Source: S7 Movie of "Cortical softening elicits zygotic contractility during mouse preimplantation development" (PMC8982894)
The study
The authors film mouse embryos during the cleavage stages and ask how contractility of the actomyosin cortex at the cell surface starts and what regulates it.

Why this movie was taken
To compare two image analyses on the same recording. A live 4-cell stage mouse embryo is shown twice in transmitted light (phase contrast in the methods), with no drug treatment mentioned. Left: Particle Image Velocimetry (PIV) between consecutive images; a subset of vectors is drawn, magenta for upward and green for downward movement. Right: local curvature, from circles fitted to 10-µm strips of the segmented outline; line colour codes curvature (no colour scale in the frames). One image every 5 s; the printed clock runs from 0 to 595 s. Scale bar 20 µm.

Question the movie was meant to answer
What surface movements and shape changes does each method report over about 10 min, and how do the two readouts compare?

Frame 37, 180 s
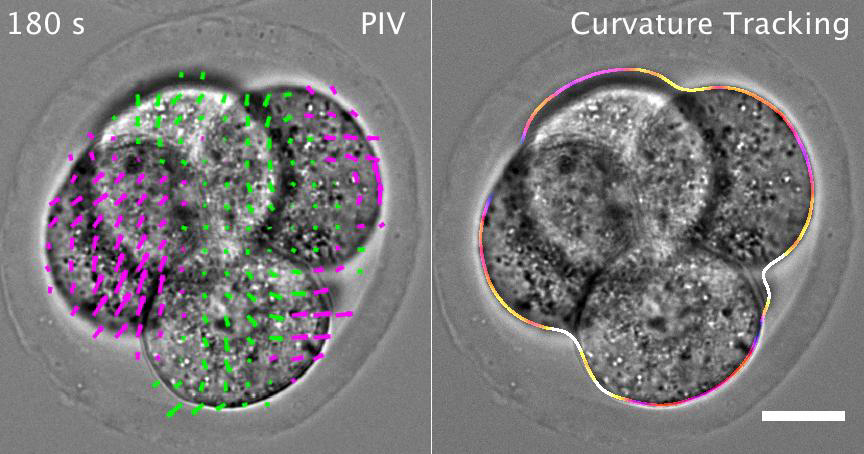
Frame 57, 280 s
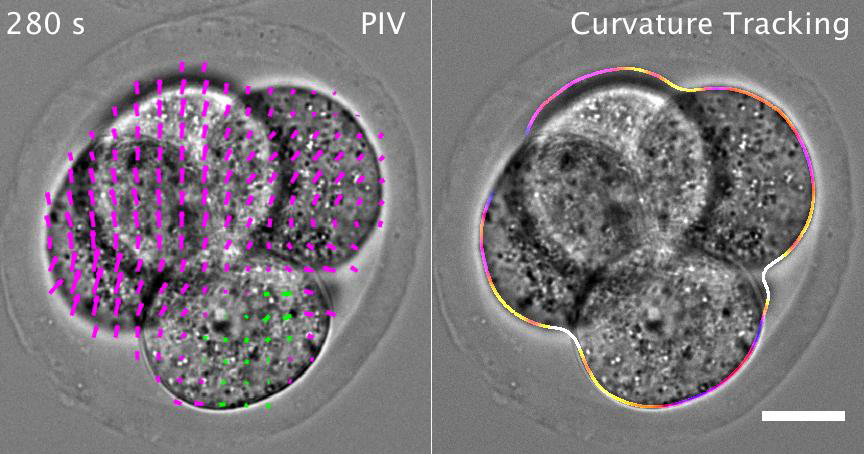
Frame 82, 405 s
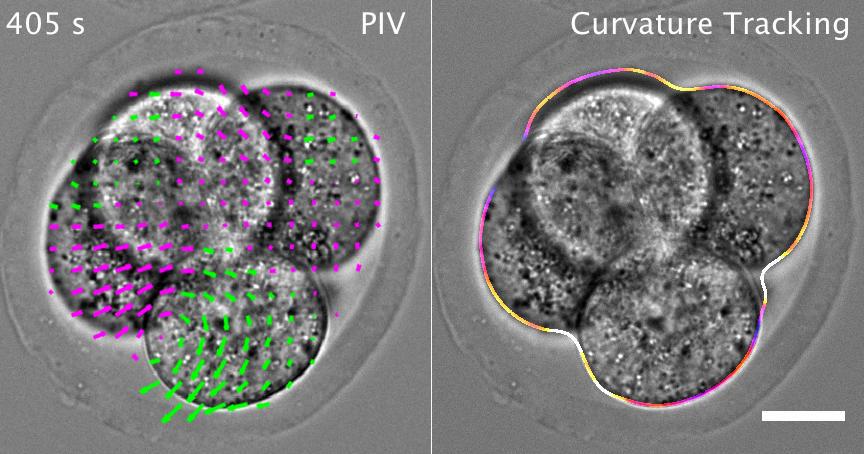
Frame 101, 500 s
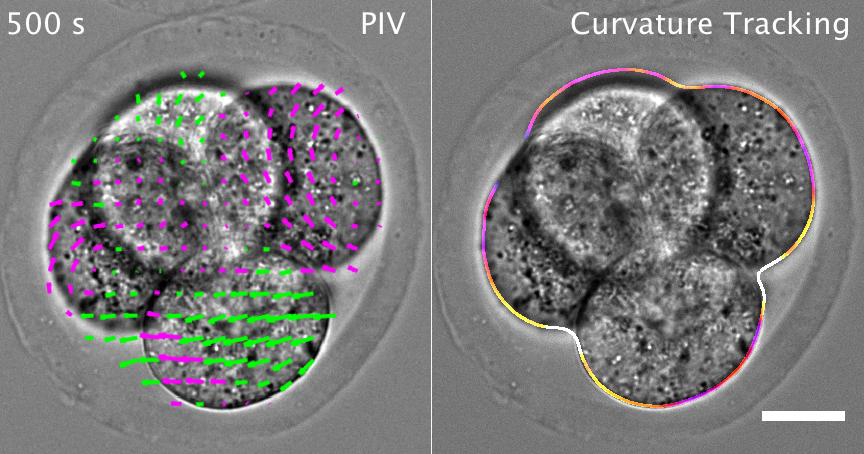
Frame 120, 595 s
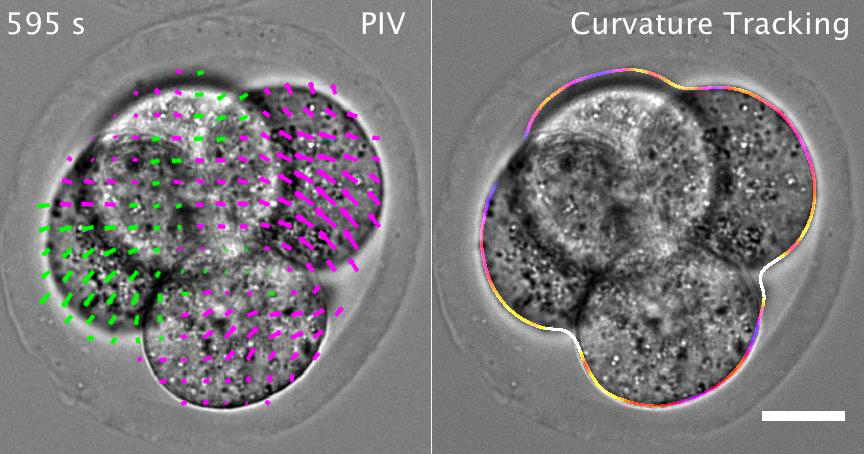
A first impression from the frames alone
Neighbouring blastomeres oscillate in opposite phase without a fixed leader. Seen: from about 200 s the two cells move in opposite directions at 235, 270, 305, 340, 370, 425, 455, 525 and 560 s. The earlier notes measured a lead that passes from one cell to the other. Known: cortical contraction waves in mouse blastomeres recur every one to two minutes. Inference: the cells may be two weakly coupled oscillators joined by their contact, with slightly different natural periods. One active cell pushing a passive partner would be expected to keep a steadier lag. Rocking about a changing axis remains possible.

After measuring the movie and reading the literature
Two touching embryo cells slide in opposite directions
In one four-cell mouse embryo, two touching cells slide back and forth past each other in opposite directions about every 72 seconds, but only 1 of 14 other cell pairs filmed at that stage did so, and why it happens here was not tested.

Limits first. The reading needs 3D imaging, myosin or force in both cells, and separation and re-pairing; none can be done on this movie. And the behaviour is rare: 1 of 14 other pairs at the 4-cell stage, 0 of 1 two-cell and 0 of 5 eight-cell pairs, the single repeat not surviving correction for 14 pairs. Weak motion and arrow masking limit these negatives.

Seen. Mouse blastomeres show periodic cortical contraction waves. In this embryo the left and bottom cells move oppositely at nine of nine named times, with a period of 70-73 s, in both clean copies of the recording. The opposition lies mainly along their contact (r=-0.81, p=0.003) and is not significant along the line joining them (r=-0.21; -0.41 in a second implementation). So the cells slide past each other. This survives removal of in-plane translation, rotation and affine deformation.

Two parts of the description change. The opposition is there from the start and only grows after 200 s. The 'passing lead' is at most 10 s, while printed arrows refresh only every 10 s. A slow wander around 180 degrees after about 280 s appears in four of four sub-region pairings, without net slip. Different natural periods cannot be established in 600 s.

Cause, inferred. One spatial mode holds half the movement; left and bottom predict each other best at zero lag; the front cell also opposes the bottom cell. I think contraction waves in one or more cells displace a neighbour the other way, which needs no coupling between clocks. A wandering phase does not discriminate, because travelling waves change the direction of push. Against this: a third of the motion is unexplained, the front cell follows at about 5 s and is not phase-locked above chance, the right cell does not take part, and other touching pairs mostly do not do it. The bottom cell's outer edge is almost still while its centre moves, which could be deformation or rolling out of the focal plane.

The paper shows this embryo with opposed arrows in S4 Fig but averages vectors over each embryo, and I found no analysis of phase between cells. Its response to referees says surface contraction moves the cells. The nearest papers opened, the source and PMC8096435, share waves and method; only the relative phase of one pair is added. The observation is sound; the coupled-oscillator reading is undecided, and one pair in one embryo cannot carry it.

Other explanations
1. Rolling or rocking, including out of plane, about 18%. For: a still outline over a moving centre; translation explains 6% and translation plus rotation 26% of variance. Against: antiphase along the contact survives in-plane rigid and affine removal; the cleft-side edge of the bottom cell moves too. The named refuting test, 3D registration, cannot be run on one focal plane.
2. Independent cells with nearly equal periods that happen to be opposite, about 13%. For: 13 of 14 other pairs at the 4-cell stage do not show it; this pair was picked by eye. Against: surrogates give this locking near 180 deg in 0.4% of draws, a figure that ignores the picking.
3. Two autonomous oscillators with real anti-phase coupling, about 10%. For: periods 70-73 s in both cells, phase near 180 deg throughout; the source paper cites persistence of waves in dissociated cells. Against: 1 of 14 other pairs; zero-lag movement is equally given by passive displacement. 'Slightly different natural periods' is untestable in 600 s and there is no net phase slip.
4. Drift, repeated frames or arrow artefact, under 1%: zona motion small, clean copies agree, frames not duplicated.

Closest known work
Nearest, opened: PMC8982894 (the source). Same embryo, same ~70-80 s movements and PIV; it cites dissociated blastomeres as showing that the waves are cell autonomous. What is left as new is only the measured relative phase of one cell pair and its direction along the contact.
PMC8096435 (opened by passages): PIV of periodic contractions in 8-cell wild-type and Myh9/Myh10 mutant embryos; same method and waves; the passages read contain no phase between neighbours.
PMC4445457 (abstract opening only): coordination of contractile pulses between cells in fly ventral furrow; different tissue.
PMC6235569 (abstract opening only): imposed shear gives collective epithelial oscillations needing actomyosin and E-cadherin; different system.
The 2015 work cited as ref 22 for autonomy was not found and not read. Four further searches returned no report of antiphase sliding of blastomeres; that is an absence in a limited search.

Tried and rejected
Edge tracking of the bottom cell beyond about 75 deg jumped to another boundary (radius 40 to 60 px), so those angles and its 'minus body' map were not used; kymographs at 95 and 115 deg replaced them. Curvature recomputed from the coloured outline was dominated by clefts and fitting errors. A first batch on other embryos returned nothing and one zona patch ran off the image; both rerun. Arrow-masked tracking, validated on the main movie, gives r 0.84-0.93 for three cells but 0.66 for the front cell in x, so negatives in S3, S9 and S10 carry that loss, and motion there was weaker (about 0.03-0.12 um). Some zona patches were noisy (0.1-0.19 um rms). The circular-shift test was uninformative. Period difference was not resolvable.

